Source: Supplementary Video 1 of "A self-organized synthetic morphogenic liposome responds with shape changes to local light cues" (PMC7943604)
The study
The authors build cell-free model systems by enclosing purified pig brain tubulin, GTP and centrosomes (from the human cell line KE-37) in giant unilamellar vesicles (GUVs, about 25 µm across), where microtubules form asters. They ask how microtubules, the membrane and, in other experiments, a light-controlled signalling system affect each other.

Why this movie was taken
It tests asters under two membrane conditions without the signalling system. The sample is warmed from about 20 to 34 °C, a treatment used to promote microtubule growth. Left: GUV with a rigid membrane (iso-osmotic). Right: GUV with a deformable membrane (osmotically deflated, hyper-osmotic outside). Yellow is fluorescent tubulin (about 10% Alexa568-labelled), both free and in microtubules; confocal time-lapse. Each panel has its own clock: 0 to 2460 s left, 0 to 605 s right. Scale bars are probably 10 µm, as in the matching figure; the bars differ in length, so the panels differ in magnification.

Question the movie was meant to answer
During warming, what happens, if anything, to the aster, the centrosome position and the GUV outline, and does this differ between rigid and deformable membranes?

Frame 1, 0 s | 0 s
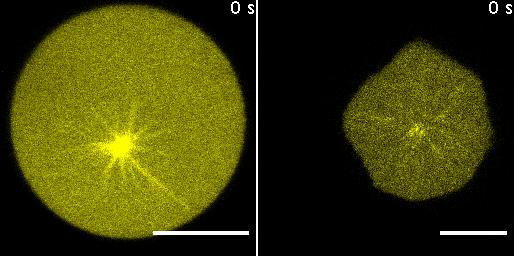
Each vesicle is a stripped-down cell: a centrosome nucleates microtubules from GTP-tubulin, and a lipid membrane confines them. With no motors listed among the contents, the likely force on the membrane is pushing by growing microtubule ends. Warming favours tubulin addition, so the experiment asks which gives way as microtubules lengthen. A taut membrane should make them stop, bend or slide and push back on the centrosome, whereas a deflated one has spare area and low tension and could yield.

Both vesicles already hold an aster, but much tubulin appears unpolymerised, since a diffuse tubulin signal fills each lumen and leaves a reserve for growth. In the rigid GUV, about 24 µm across if the bar is 10 µm, the centrosome sits roughly 3 µm off centre. Most of its microtubules are short, and one long fibre, perhaps a bundle, nearly reaches the membrane, yet the outline stays circular, as expected under tension.

The deflated GUV has a fainter aster near its middle, with sparse fibres, some directed toward the periphery. Its outline is already bluntly polygonal. Microtubule tips may be propping out the corners, but a floppy membrane can also be irregular by itself, and one optical section misses fibres out of plane.

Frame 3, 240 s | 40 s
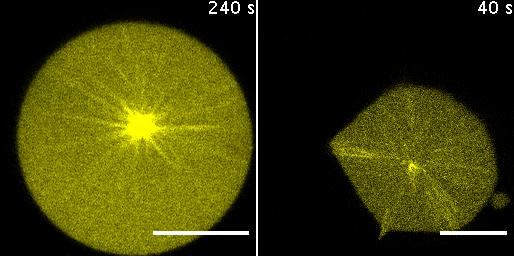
In the deflated GUV, growing microtubules probably push the membrane outward wherever their tips gather. The earlier ambiguity about its corners now leans toward propping by fibres: at 20 s two fibres converge on a sharpened corner, and by 40 s a dense bundle fills another, while a narrow spike with tubulin signal inside juts from the rim. Low tension and spare area would let a few microtubules gather and draw out a point. The first corner has rounded again by 40 s, its fibres faint, so these contacts are short-lived; the microtubules may have depolymerised, slid away or left the focal plane. The centrosome stays near the middle as the whole vesicle shifts.

In the rigid GUV the outline stays circular while the aster becomes denser and longer-armed over 240 s. Its centrosome moves from nearly 3 µm to little over 1 µm off centre, mostly by 120 s. Microtubules pushing against an unyielding wall could centre it, though diffusion remains possible.

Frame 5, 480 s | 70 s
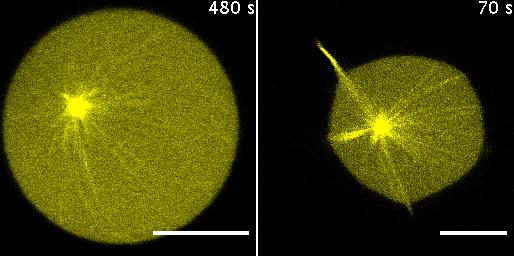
In the deflated GUV, microtubules now run from the centrosome into narrow membrane protrusions, strong evidence that fibres hold the membrane out. The pointed corners of 40 s give way to a rounder body with a new spike about 5 µm long at 60 s and 6 µm at 70 s, while the narrow spike of 40 s probably persists as a smaller protrusion about a third of the way round the rim. Low tension lets membrane wrap bundles as tubes, and bundling stiffens them against buckling. Typical tubulin addition, a few µm per minute, is too slow to build the long spike in 20 s, so existing fibres probably gathered there or rotated into the section. The aster brightens suddenly by 70 s, but the diffuse lumen signal also rises by about a fifth, which assembly would not do, so an imaging change or thicker section probably contributes. The centrosome lies nearly 4 µm off centre, toward the long spike and a thick bundle.

In the rigid GUV, the outline stays circular, but the centrosome moves from about 1.5 to 5 µm off centre, so the earlier centring did not last. Longer fibres on its far side could push it across; slow diffusion remains possible.

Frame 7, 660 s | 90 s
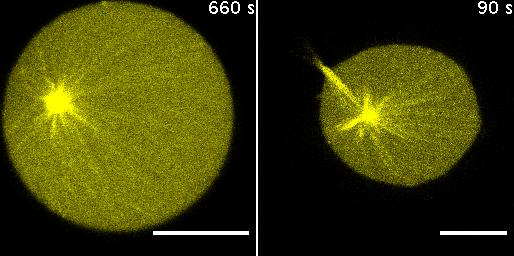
In the deflated GUV, the membrane relaxes wherever microtubules stop reaching it. The smaller protrusion shrinks at 80 s and is gone by 90 s, while the fibre that led into it fades short of the rim. Tension need only be slight to retract an unsupported tube. The thick side bundle, which touched the membrane at 70 s, now ends well inside, its visible length falling from nearly 8 to about 4.5 µm. That rate of roughly 10 µm/min fits rapid microtubule shortening, but the bundle may have tilted out of focus. The long spike persists, though its outer part is faint and blurred while the bundle at its base is bright, probably because the tip left the section or holds fewer fibres. The centrosome sits nearly 5 µm off centre, still on the spike's side.

In the rigid GUV, the centrosome reaches about 6.5 µm off centre by 600 s, then holds there. Faint long fibres on its far side are consistent with asymmetric pushing, while the outline stays circular.

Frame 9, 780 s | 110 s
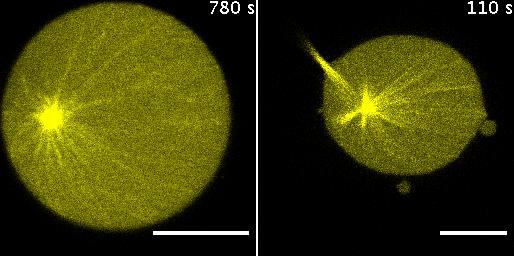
In the deflated GUV, microtubules keep the long protrusion supported, as the bright bundle now continues past the rim and the visible spike lengthens from about 5 to 7 µm. Its earlier faint tip was therefore probably out of focus rather than retracting. Long fibres on the opposite side now fan out and at least one nearly reaches the rim, so pushing there could help drive the centrosome into the spike, and it lies about 5.5 µm off centre. Small round bodies about 2 µm wide, dimly filled with tubulin, lie just outside the rim, one by 100 s and another by 110 s. The second stands where a similar body was visible at 40 and 60 s, so it is probably the same one returning to the section while held near the membrane. Buds of spare membrane, sections through out-of-plane protrusions and neighbouring vesicles would all look like this; no budding is seen.

In the rigid GUV, fibres now span much of the lumen, some reaching near the far wall, about 18 µm away. This strengthens the case for asymmetric pushing: the centrosome stays pinned 6.5–7 µm off centre, shifting mainly along the wall while the outline stays circular.

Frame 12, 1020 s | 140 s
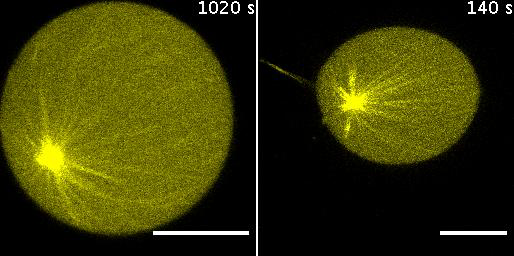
In the deflated GUV, microtubules probably shift between membrane tubes rather than supporting one fixed spike. The thick bundle still crosses the rim at 120 s, but by 130 s it ends at a blunt corner beside a thin, tubulin-containing tube. At 140 s that corner is smooth and the bundle a stub, while the tube extends at least 9 µm to the field edge. Polymerisation is too slow for that, so an existing tube probably swung into the section. The vesicle may be turning slowly: from 110 to 120 s, the spike and both small round bodies move the same way round the rim by about 6°, and the bodies are out of view by 140 s. The tube points roughly back to the centrosome, though no continuous fibre joins them. Opposite it, long fibres fan toward a smooth, oval rim, consistent with pushing the centrosome, now about 6.5 µm off centre.

In the rigid GUV, the centrosome slides about 4 µm along the wall at roughly 1 µm/min and ends nearly 8 µm off centre. Long fibres curve across the lumen and along the wall, as expected if compression bends them while the membrane stays circular. Slow vesicle rotation could contribute to the sliding, but not to the added offset.

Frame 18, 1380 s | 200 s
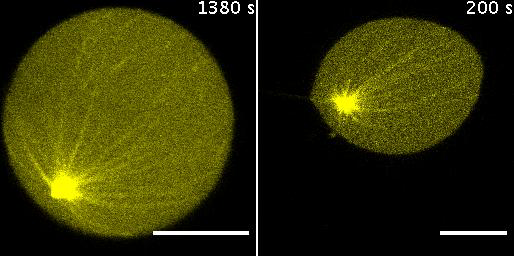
In the deflated GUV, microtubules now appear to push on opposite ends of the vesicle at once. From 150 to 170 s, long fibres converge on the far rim, and the membrane there sharpens into a corner joined to the centrosome by a fibre about 20 µm long. By 180 s that corner is blunt and the fibre no longer visibly reaches it. Shortening is possible, since single brain microtubules can lose 6–7 µm in 10 s (about 40 µm/min at 30 °C, PMC4933209). However, two thick bundles beside the centrosome vanish together while the diffuse lumen signal falls by nearly a fifth, so an imaging change or thinner section probably hid fibres. The blunted outline is better evidence that the membrane lost support there. The rim tapers toward the tube, now faint. The centrosome moves from nearly 7 to about 8 µm off centre, consistent with pushing from the far side.

In the rigid GUV, the centrosome slides another 3 µm or so along the wall and reaches nearly 9 µm off centre, mostly after 1140 s. Its wall-facing side flattens as fibres fan across the lumen, suggesting that microtubules facing the wall shortened or were deflected. The membrane stays circular; its brief apparent shrinkage is probably a focus shift.

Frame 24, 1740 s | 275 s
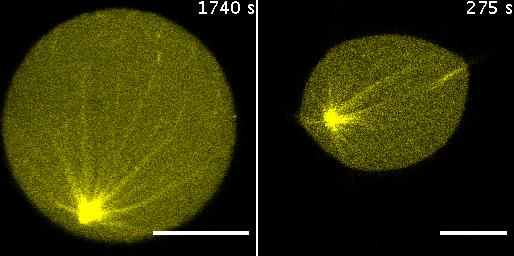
In the deflated GUV, microtubules now hold out both ends of the vesicle, drawing it into a lemon shape. Several long fibres converge on the far corner, which sharpens by 210 s and becomes a spike about 2 µm long by 230 s. The visible spike then fades, but by 275 s a bright bundle fills the corner and a faint tube continues beyond it. Low tension probably lets the tips slide together and bundle where the membrane narrows, which reinforces the protrusion. At the centrosome's end, the faint tube brightens at 240 s, so focus probably explains its earlier dimming, and by 275 s a fibre enters the tapered rim. The centrosome stays about 8 µm off centre, as if wedged there. Its aster briefly splits into thick arms, then looks compact again, suggesting tilt or refocusing.

In the rigid GUV, the centrosome slides another 3 µm or so along the wall, mostly by 1500 s, then nearly stops about 9.5 µm off centre. Long fibres still fan across the lumen or curve near the wall, and the membrane stays circular.

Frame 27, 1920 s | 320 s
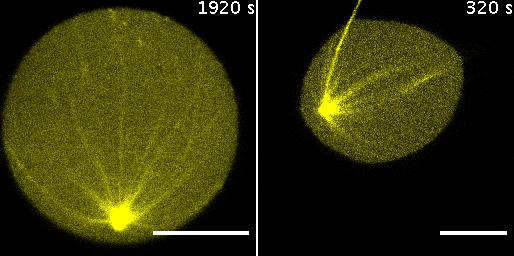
In the deflated GUV, a thick microtubule bundle now runs unbroken from the centrosome across the rim to the field edge, over 16 µm, with about 4 µm outside the main body. Membrane is unlabelled but presumably sheathes it, since the lumen keeps its tubulin. A short fibre already pointed that way at 275 s, and a faint tube stood beyond that rim at 305 s, so the jump in brightness by 320 s probably reflects an existing bundle swinging into the section; polymerisation is far too slow. Elsewhere the lemon shape relaxes: the taper beside the centrosome rounds by 290 s, and the opposite corner blunts as its bundle ends about 3 µm short, although a faint tube still shows beyond it. The centrosome nevertheless stays about 8 µm off centre, so the taper was not wedging it there.

In the rigid GUV, the aster and its surroundings probably rotate together. The centrosome resumes moving, about 3 µm along the wall and mostly by 1860 s, at a nearly steady 9.5 µm offset. Small tubulin-bright dots near the opposite wall turn the same way through a similar angle, about 20°, so the movement need not come from unequal pushing on the centrosome itself. Fibres fan across the lumen more symmetrically, and the membrane stays circular.

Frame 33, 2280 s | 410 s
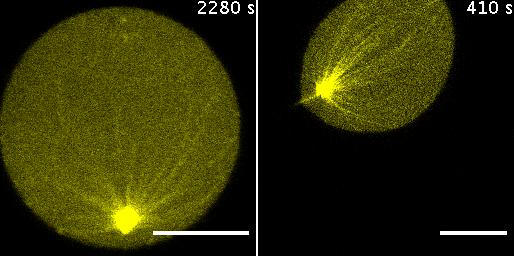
In the deflated GUV, the membrane has probably pushed back on the thick microtubule bundle. The straight, protruding bundle of 320 s is replaced by 335 s by an arc about 20 µm long, lying wholly inside and following the rim, while the protrusion there is gone. Membrane tension may have retracted the tube and buckled the bundle, so even a slack membrane could win. The vesicle's long axis also turns by about 15° in the same step, so a tilted tube leaving the section and a different bundle entering it remain possible, but the similar brightness and the shared origin favour the same bundle. The arc dims, recovers by 365 s and fades by 380 s, which suggests tilt or defocus. Pushing then shows up on the opposite side of the centrosome: the nearby rim sharpens by 380 s, and by 395 s a short fibre fills a spike 1–2 µm long. Polymerisation could build that, with the centrosome still 8–9 µm off centre.

In the rigid GUV, the centrosome moves about 2 µm along the wall by 1980 s, then mostly returns, still roughly 9.5 µm off centre. The bright dots opposite it stay 165–180° away throughout, which again fits rotation of the aster and its far side as a unit. Its long fibres fade after 2160 s, from shortening or defocus, while the outline stays circular.

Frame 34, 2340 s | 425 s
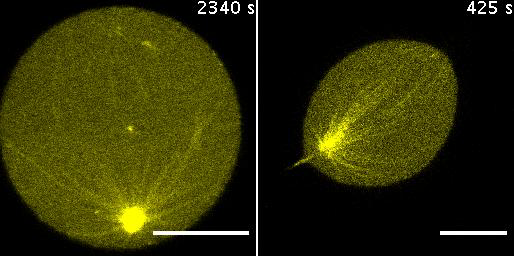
In the deflated GUV, a microtubule bundle is probably extending the new tube beside the centrosome. The protrusion lengthens from about 2 to 4 µm beyond the rim within 15 s and stays filled with tubulin signal back toward the aster. That is about 8 µm/min, faster than typical tubulin addition, so polymerisation alone probably does not explain it; more of a tilted tube may have entered the section, or fibres may have slid outward. The centrosome stays roughly 9 µm off centre and about 3 µm from the tube's base. Long fibres still fan toward the opposite side, and one curves near the adjacent rim, so far-side pushing remains plausible. The main body stays smoothly egg-shaped: the bundle deforms the membrane only locally. The whole vesicle shifts about 8 µm, from drift or recentring rather than aster force.

In the rigid GUV, long fibres reappear, some nearing the side walls. Regrowing over 10 µm in 60 s is unlikely, so the earlier fading was probably mostly defocus. The centrosome barely moves, still about 9.5 µm off centre, and the outline stays circular.

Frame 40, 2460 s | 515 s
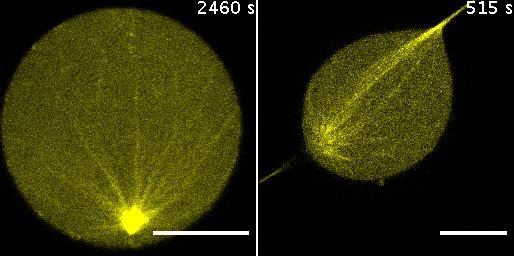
In the deflated GUV, microtubules spanning the lumen probably gather into one bundle that holds the membrane out at the far end, turning the egg shape into a teardrop. Long fibres reach the far rim by 440 s and the corner sharpens by 455 s. A faint tube is already visible beyond that corner at 440 s, before the bundle runs into it, at much the same end as the spike of 230 s and the faint tube that followed. By 470 s a bowed bundle enters it, and by 485 s the bundle is straighter and crosses the rim to the field edge, about 28 µm from the centrosome. The sudden bright tube is therefore probably an existing one coming into the section or filling with fibres, rather than a new one built by polymerisation. The flanks do change shape, curving inward as when a narrow tube is drawn from slack membrane, and straightening suggests that yielding membrane relieved compression. The opposite tube also lengthens to at least 8 µm, aligned with the centrosome, which stays about 9 µm off centre until its aster dims from 500 s, probably from tilt or defocus.

In the rigid GUV, fibres fan across the lumen while the centrosome stays about 9.5 µm off centre and the membrane circular. Its recording ends at 2460 s, so later stillness is not evidence of arrest.

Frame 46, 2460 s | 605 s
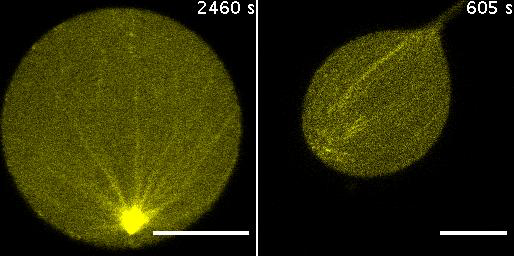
In the deflated GUV, the microtubule bundle and the slack membrane hold a persistent teardrop, the longest-lasting large deformation here. The bundle runs into the far tube until about 590 s. By 605 s its bright part ends roughly 4 µm short of the neck and the tube is dim and broad, yet the neck remains. An unsupported tube should retract, as earlier ones seemed to, so some fibres probably still support it out of focus; slow retraction just beginning is also possible. The bundle bows again after straightening, so its compression was not lastingly relieved. The opposite tube fades by 530 s and is gone by 545 s, probably by leaving the section, although rapid shortening could contribute. The aster breaks into separate fibre segments with no bright focus, so the centrosome has probably left the section and its position is uncertain.

The rigid GUV has no new data. Over its recording, its outline stayed circular while the aster became eccentric, whereas the deformable membrane yielded to bundles; with one vesicle each, this comparison is suggestive.

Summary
Each vesicle encloses a centrosome that nucleates microtubules from a shared pool of GTP-tubulin. Warming should favour growth, and growing tips probably push on the membrane. What yields then depends on membrane tension and microtubule stiffness.

In the rigid GUV, the aster became denser and longer-armed while the outline stayed circular. The centrosome moved from about 3 to 1.5 µm off centre by 240 s, then outward to 6.5 µm by 600 s and about 9.5 µm by 1740 s, also moving along the wall. Long fibres across the lumen suggest asymmetric pushing outward; from about 1500 s the movement along the wall looks more like rotation of the whole aster.

In the deflated GUV, the initial blunt polygon grew short-lived corners, then microtubule-filled tubes from about 60 s. The centrosome became eccentric, about 8 µm by 200 s. The vesicle turned lemon-shaped by 275 s; a protruding bundle seen at 320 s was replaced by an internal arc at 335 s. From 485 s a bright far-side tube gave a teardrop that persisted to 605 s. Focus and an imaging change between 70 and 170 s explain some sudden appearances and losses.

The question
The movie answers partly. The aster grew visibly in the rigid GUV (0 versus 660–2460 s), and longer fibres and bundles appeared in the deflated one. Outline differs clearly: the rigid GUV stayed circular throughout, whereas the deflated GUV made tubes and changed shape (90, 275, 485–605 s). Two of the study's other movies agree, although they contain signalling components: before light, a rigid vesicle was round and a deflated one irregular. Centrosome position differs less: both became eccentric (1380 s; 200 s), so decentring does not require a deformable membrane. In the deflated GUV, the final position is uncertain because the aster left focus. Cause remains open: there is one vesicle per condition, temperature is not displayed, no unwarmed control is shown, recordings differ in length, and single sections miss out-of-plane fibres. Dimming of the rigid lumen does not show tubulin depletion: the summed signal falls too, and the loss follows the number of images more closely than elapsed time, as in bleaching.

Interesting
1. The rigid GUV's centrosome passes near the centre, then leaves it. Long microtubules may make the centred state unstable. Its later path along the wall, including a reversal after 1980 s, is matched by tubulin-bright dots on the opposite side, so aster and far side probably rotate as a unit. Decentring is certain, its cause moderately so. Test: track centrosome and membrane landmarks in 3D, then depolymerise microtubules by cooling.

2. Microtubules gather into thick bundles at tubes, although no crosslinker is listed. Other tubulins made in vesicles also deform membranes without associated proteins (PMC12078856). Membrane tension may zip fibres together and stabilise the tube; the internal arc at 335 s suggests that the balance can reverse. Moderately sure. Test: label membrane, image rapidly in 3D and vary tension by micropipette.

3. Tubes may outlast their visibility. The far-end spike of 230 s is followed by a faint tube to 320 s and only hints after that, until a faint tube is again clear at 440 s, before the bright bundle enters. The same end may thus be deformed repeatedly, or one tube may persist out of focus. Low to moderate confidence. Test: follow a membrane dye through the whole volume, and ask whether bundles re-enter old tubes.

